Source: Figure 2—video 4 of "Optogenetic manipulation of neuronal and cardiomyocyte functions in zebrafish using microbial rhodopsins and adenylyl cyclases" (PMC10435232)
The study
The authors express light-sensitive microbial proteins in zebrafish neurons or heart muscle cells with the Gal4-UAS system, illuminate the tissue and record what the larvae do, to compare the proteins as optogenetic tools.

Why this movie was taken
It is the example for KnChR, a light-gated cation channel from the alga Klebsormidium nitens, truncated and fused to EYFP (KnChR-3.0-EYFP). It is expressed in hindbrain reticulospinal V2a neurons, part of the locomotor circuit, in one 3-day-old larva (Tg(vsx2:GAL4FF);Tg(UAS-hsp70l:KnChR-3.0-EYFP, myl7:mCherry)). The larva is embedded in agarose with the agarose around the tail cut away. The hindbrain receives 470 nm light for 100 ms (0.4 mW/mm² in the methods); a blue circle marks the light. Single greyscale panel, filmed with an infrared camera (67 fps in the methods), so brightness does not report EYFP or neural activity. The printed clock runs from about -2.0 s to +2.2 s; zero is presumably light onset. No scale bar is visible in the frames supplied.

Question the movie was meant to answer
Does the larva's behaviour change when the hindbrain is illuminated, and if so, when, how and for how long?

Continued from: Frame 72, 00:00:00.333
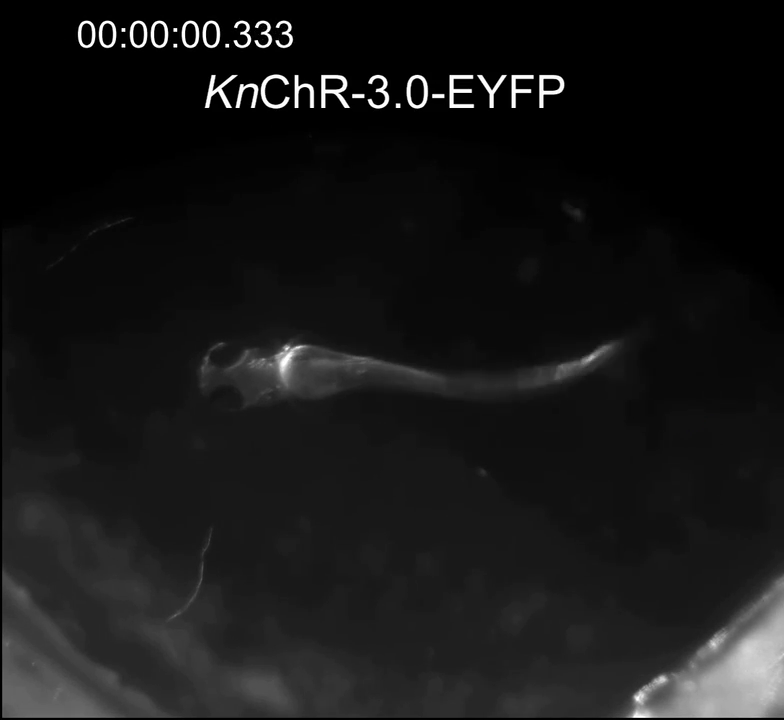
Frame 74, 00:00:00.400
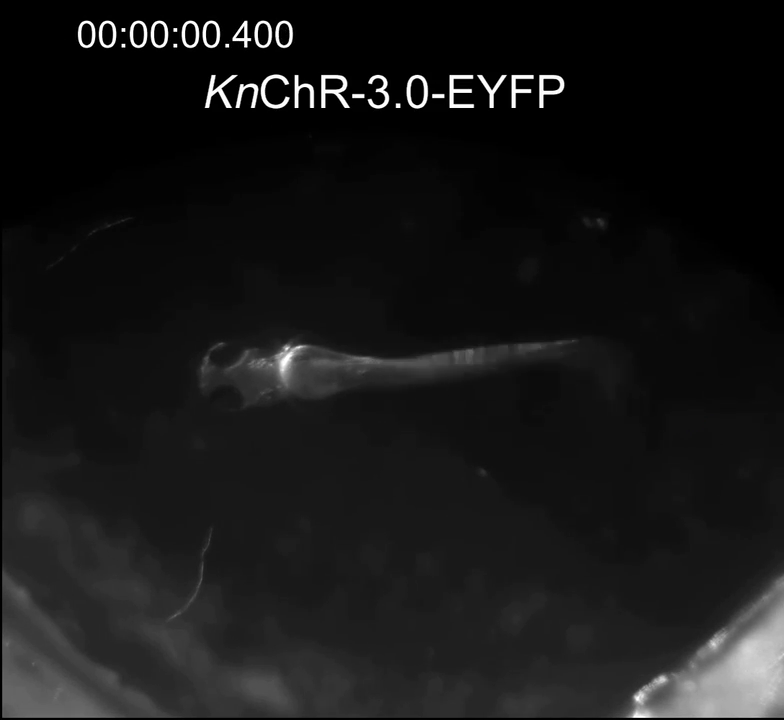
The larva is still swimming 267 to 300 ms after light-off, now with a shallow wave rather than the early steep bends. Its tail first rose a little further on the side of the first bend, so my reading that it was already near its turning point was slightly early. The S shape then inverted: the trunk moved over to that side, while the blurred tail tip swung down toward the opposite flank.

The tip moved opposite to the body just ahead of it. Water drag alone would only hold it back, so caudal muscle on the opposite flank has probably contracted, although elastic recoil may help. Trunk and tail therefore remain in different phases, as in swimming, but an inversion does not show the wave's direction.

The similar posture over 33 ms need not mean a slower beat. Most of a beat at a little over 20 Hz, or a whole one at about 30 Hz, could have passed unseen, catching the tail on either side of a turning point. Smaller bends with continued alternation fit fading motor drive, while spinal rhythm generation persists.

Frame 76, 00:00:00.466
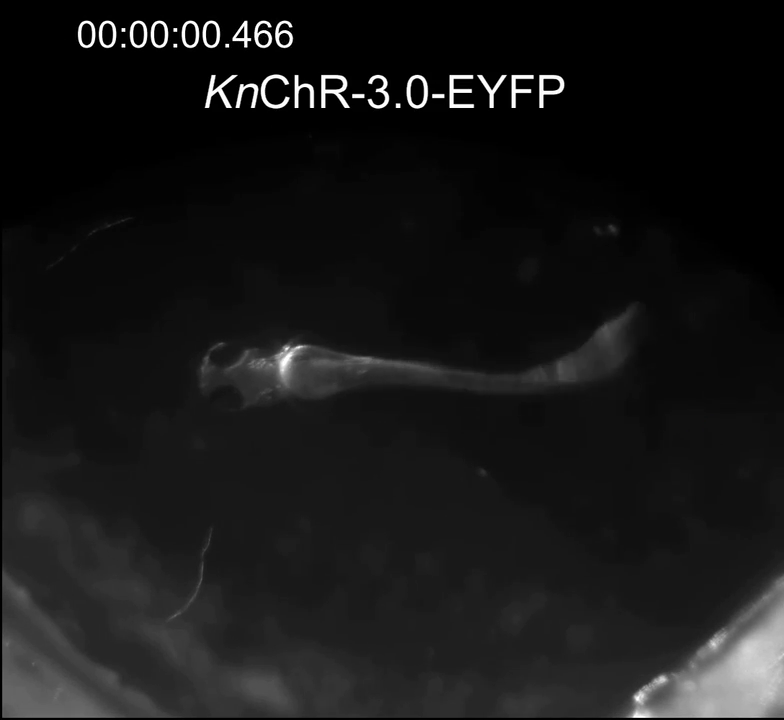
The larva is still swimming 333 to 366 ms after light-off. Its tail completed the swing to the opposite flank, then returned to the side of the first bend while the trunk leaned the other way. Muscle segments on the inner side of this curve have probably shortened, so left-right motor output continues. The tip still reaches well off axis, so drive shows no clear further decline.

The bend toward the opposite flank appears successively in the tail tip, mid-body and rostral trunk, as if travelling headward. In other work, larvae send waves from tail to head when struggling, but those bends are slow and large, whereas these are fairly shallow. More likely, each 33 ms step spans more than half a cycle, making a normal head-to-tail wave seem to run backward. That would mean very roughly 20 Hz, ordinary for larval swimming, and it weakens my suggestion of a slowing beat.

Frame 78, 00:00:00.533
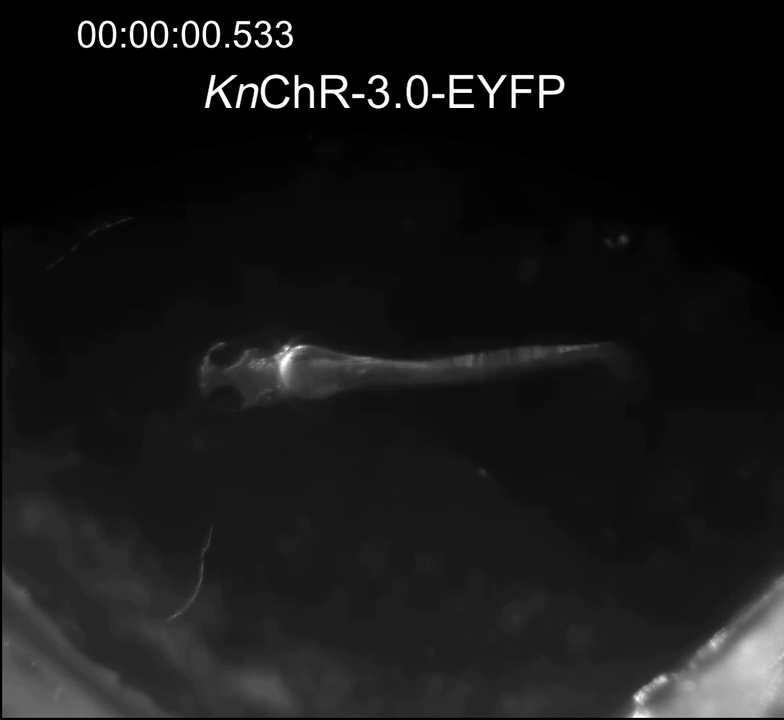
The larva is still swimming 400 to 433 ms after light-off, about four times as long as the flash. Its tail held nearly the same raised curve for one sample, then the S inverted: the trunk and most of the tail moved to the side of the first bend, while the blurred tip turned toward the opposite flank. The body ahead is sharp enough to show muscle segments, so it is probably near a turning point while the tip is still sweeping.

This sequence closely repeats the one 133 ms earlier, which suggests an organised rhythm rather than decaying twitches. Three beats per repeat would be about 22 Hz, in line with my rough 20 Hz and with the 20 to 40 Hz motor rhythm recorded in larvae of this age (PMC7029186). The near-unchanged sample is compatible with that: three-quarters of a beat per step can catch the tail at similar positions before and after a turning point. A slower beat of about 7 to 8 Hz would leave the same series, so sampling alone cannot exclude it.

The raised tail reaches about as far in both repeats, but the inverted curve is a little shallower this time, so motor drive may be starting to ease again. Spinal rhythm generation, V2a firing or residual KnChR current could sustain it.

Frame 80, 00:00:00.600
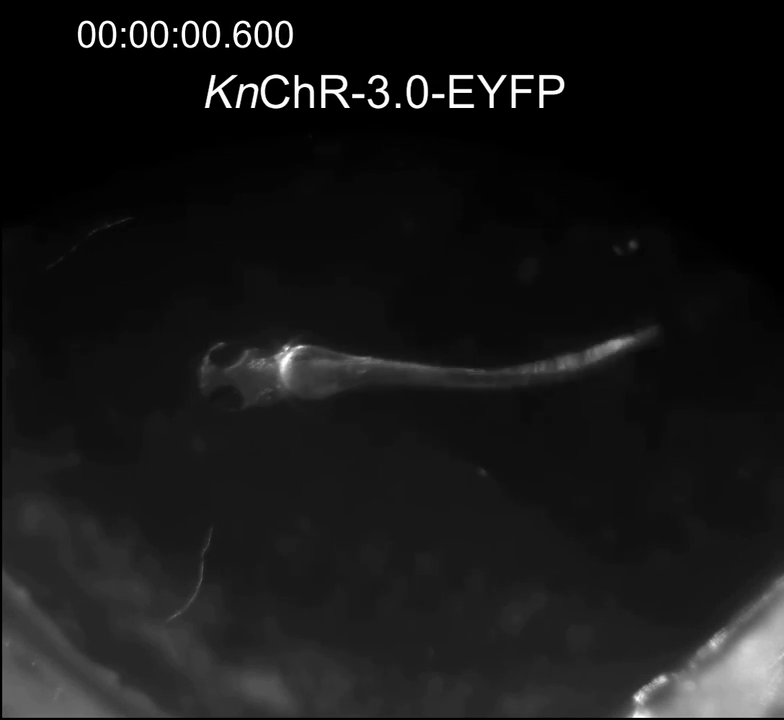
The larva is still swimming 467 to 500 ms after light-off, nearly five times the length of the flash, but its bends are getting smaller. Its tail crossed to the opposite flank, then returned to the side of the first bend while the trunk leaned the other way. Passive ringing would probably have died out in water by now, so spinal circuits are presumably still sending alternating volleys to left and right muscle.

This S shape resembles those 133 and 267 ms earlier, and the opposite-flank bend again appears first at the tip and last in the trunk. The recurring pattern strengthens the case for a steady rhythm of about 22 Hz, with sampling making a normal wave seem to run headward; a genuine 7 to 8 Hz wave is not excluded.

Compared with the matching postures 133 ms earlier, the swing to the opposite flank fell from about 9% to 6% of body length, and the raised tip from about 11% to 6%. The rhythm keeps its pattern while its amplitude drops, as expected if fewer motor neurons are recruited per beat as descending drive declines. The persistence alone cannot separate residual KnChR current from self-sustained circuit activity.

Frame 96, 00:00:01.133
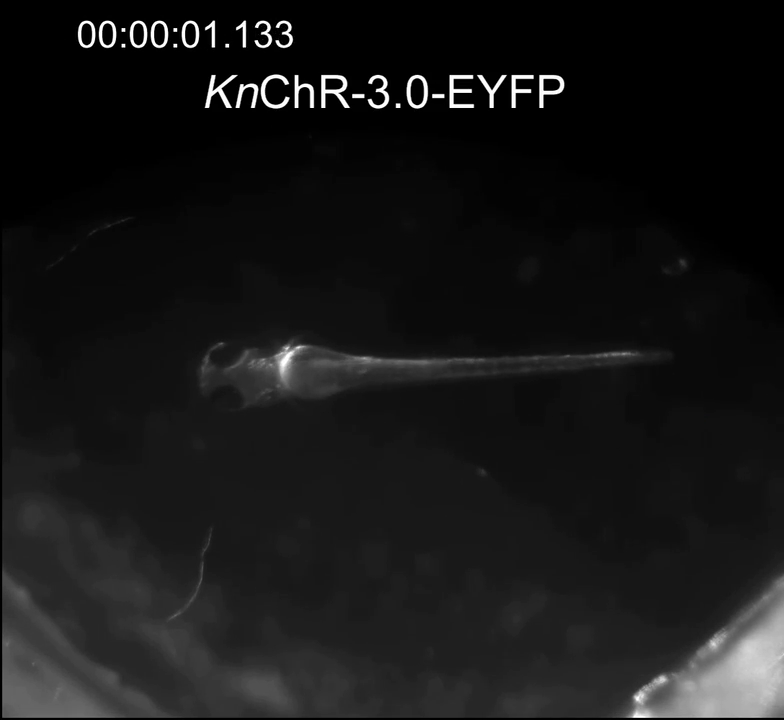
The larva has stopped swimming. After the raised posture at 0.60 s its tail made one last shallow bend to the opposite flank at 0.633 s, about 4% of body length, and by 0.667 s it was almost straight, with no further bend up to 1.13 s. The bout therefore lasted about 0.63 to 0.70 s, ending roughly 0.5 to 0.57 s after light-off.

This last bend is smaller than the one to the same flank before it, so swimming faded over its final beats before ending. Recruitment of motor neurons probably declined until drive could no longer keep the rhythm going, as V2a firing fell with KnChR closing or circuit adaptation. Active stop signals from the hindbrain could have ended the last beats. The tail first rests about 2% of body length off its line and creeps back over roughly 0.4 s, too slowly for a beat, probably as muscle and tissue relax.

A particle drifting tailward beside the tail, probably debris shed from the trunk early in the bout, slows once the tail stops, as expected of water pushed backward by swimming. This weakly favours a normal head-to-tail wave over the genuine headward wave I had left open.

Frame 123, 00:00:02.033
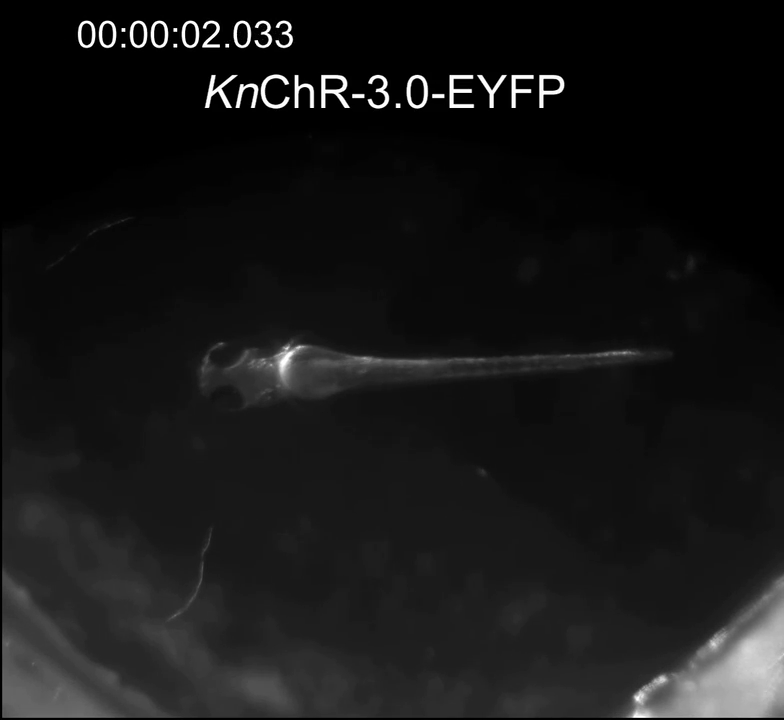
The larva stays at rest, and its spinal circuits produce no second swim bout. Trunk and tail keep the same near-straight line in every frame from 1.13 to 2.03 s, so even a brief twitch would probably have shown. The quiet period since the bout ended is now nearly 1.4 s, about twice the bout's length.

The flash was therefore followed by one self-limited bout, with movement already present at clock zero. V2a drive has probably fallen below the threshold for swimming, with KnChR largely closed, although weak current or subthreshold firing would be invisible here. The straight posture gives no sign of sustained one-sided contraction. One larva and one flash cannot exclude coincidence, but a visual startle is unlikely because movement began far sooner than such startles usually do.

The particle beside the tail creeps only about 2% of body length further and halts by about 1.6 s. Water that coasts to rest after the tail stops would do this, so the tailward drift remains weak support for a normal swimming wave.

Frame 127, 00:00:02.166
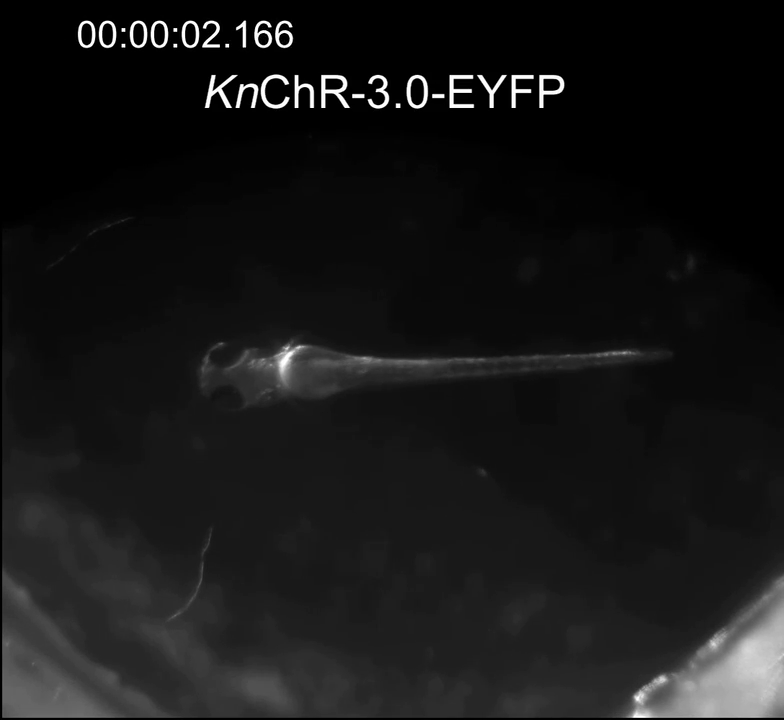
The larva did not visibly change: trunk and tail hold the same near-straight resting line from 2.03 to 2.17 s. These samples are only 33 ms apart, so even a brief twitch would probably have shown. The spinal circuits have now gone about 1.5 s without a visible second bout, and the return to a near-straight posture gives no sign of a lasting left-right imbalance in muscle drive.

The record therefore shows rest, then left-right swimming already under way at clock zero, lasting about 0.63 to 0.70 s and outlasting the 100 ms flash by roughly half a second, then rest again. That is consistent with KnChR briefly pushing V2a neurons above the threshold for swimming. The sustained rhythm could reflect slow channel closing, circuit persistence or both; separating these needs recordings from the neurons. Linking the bout firmly to KnChR still needs repeated trials and channel-free siblings. In a related study using the same flash, siblings without the channel moved in only about 9% of trials (PMC10435233), so a direct response to the light is possible but unlikely.

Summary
Hindbrain reticulospinal V2a neurons excite spinal circuits, which alternate left and right muscle contraction to produce swimming. KnChR should depolarise these neurons during 470 nm light, although the movie shows only the resulting behaviour.

The larva rested with its tail nearly straight from -2.016 s to the last frame before zero. At 0.000 s, in the first frame marked as lit, its tail was already bent strongly to one side. It then swung to alternate sides at each sample up to 0.200 s, with steep, escape-like bends. The light marker was gone by 0.133 s, but side switching continued, so spinal circuits probably kept sending new volleys to muscle. Bends became shallower by about 0.33 s, with trunk and tail out of phase in a pattern repeating every 133 ms. From about 0.5 s they shrank further: matched swings to one flank fell from about 9% to 6% to 4% of body length (0.433, 0.566, 0.633 s). Swimming stopped by 0.667 s, the tail crept back the last 2% of body length over about 0.4 s, and the larva stayed still until 2.17 s.

Persistent circuit activity, slow KnChR closing or both could explain swimming after the flash. Truncated KnChR closes with time constants up to about 130 ms in cultured cells (PMC7902849), so little current should remain by the end. Another channelrhodopsin in these neurons evokes bouts of about 0.68 s with the same flash (PMC10435233), so this bout length is not peculiar to KnChR.

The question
Yes, the larva's behaviour changes when the hindbrain is lit: it goes from rest to one bout of left-right swimming. The baseline from -2.016 s and the bends at 0.000, 0.033 and 0.066 s show the change. Onset falls within the 33 ms step ending at zero, so exact latency is unresolved. The bout lasts about 0.63 to 0.70 s, outlasting the light by roughly half a second (0.133 to 0.633 s), and rest returns from 0.667 to 2.166 s.

The movie answers when, how and how long clearly for this trial, but the cause only partly. A visual startle is unlikely: light-flash startles average about 183 ms (PMC8599482), and in the study's bPAC and OaPAC examples longer 470 nm light gave no visible tail movement for about 2.5 and 3.9 s. In the related study, siblings without the channel responded to the same flash in about 9% of trials (PMC10435233). Coincidence cannot be excluded from one trial.

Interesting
First, early bends were steep and later ones shallower, then amplitude faded over the last beats while the pattern persisted. Strong drive may first recruit additional fast motor neurons, then decline until it cannot hold the rhythm; a stop signal could end the last beats. Confidence is high for the shape change and low for the mechanism. Motor neuron recordings with graded flash lengths could test it.

Second, during swimming the caudal body looked broad with visible muscle segments (0.466 s), but narrow at rest (2.166 s). The tail probably rolls, through unequal dorsal and ventral muscle activation or passive twisting. Confidence is moderate for roll and low for cause. Two-view filming with dorsal and ventral muscle recordings could separate these.

Third, bends toward one flank appeared at the tip before the trunk, in a pattern repeating about every 133 ms. Sparse sampling of a normal wave near 22 Hz, within the 20 to 40 Hz rhythm recorded at this age (PMC7029186), is likelier than a true headward wave near 7 to 8 Hz. Confidence is moderate; filming at 500 fps or more would settle it.

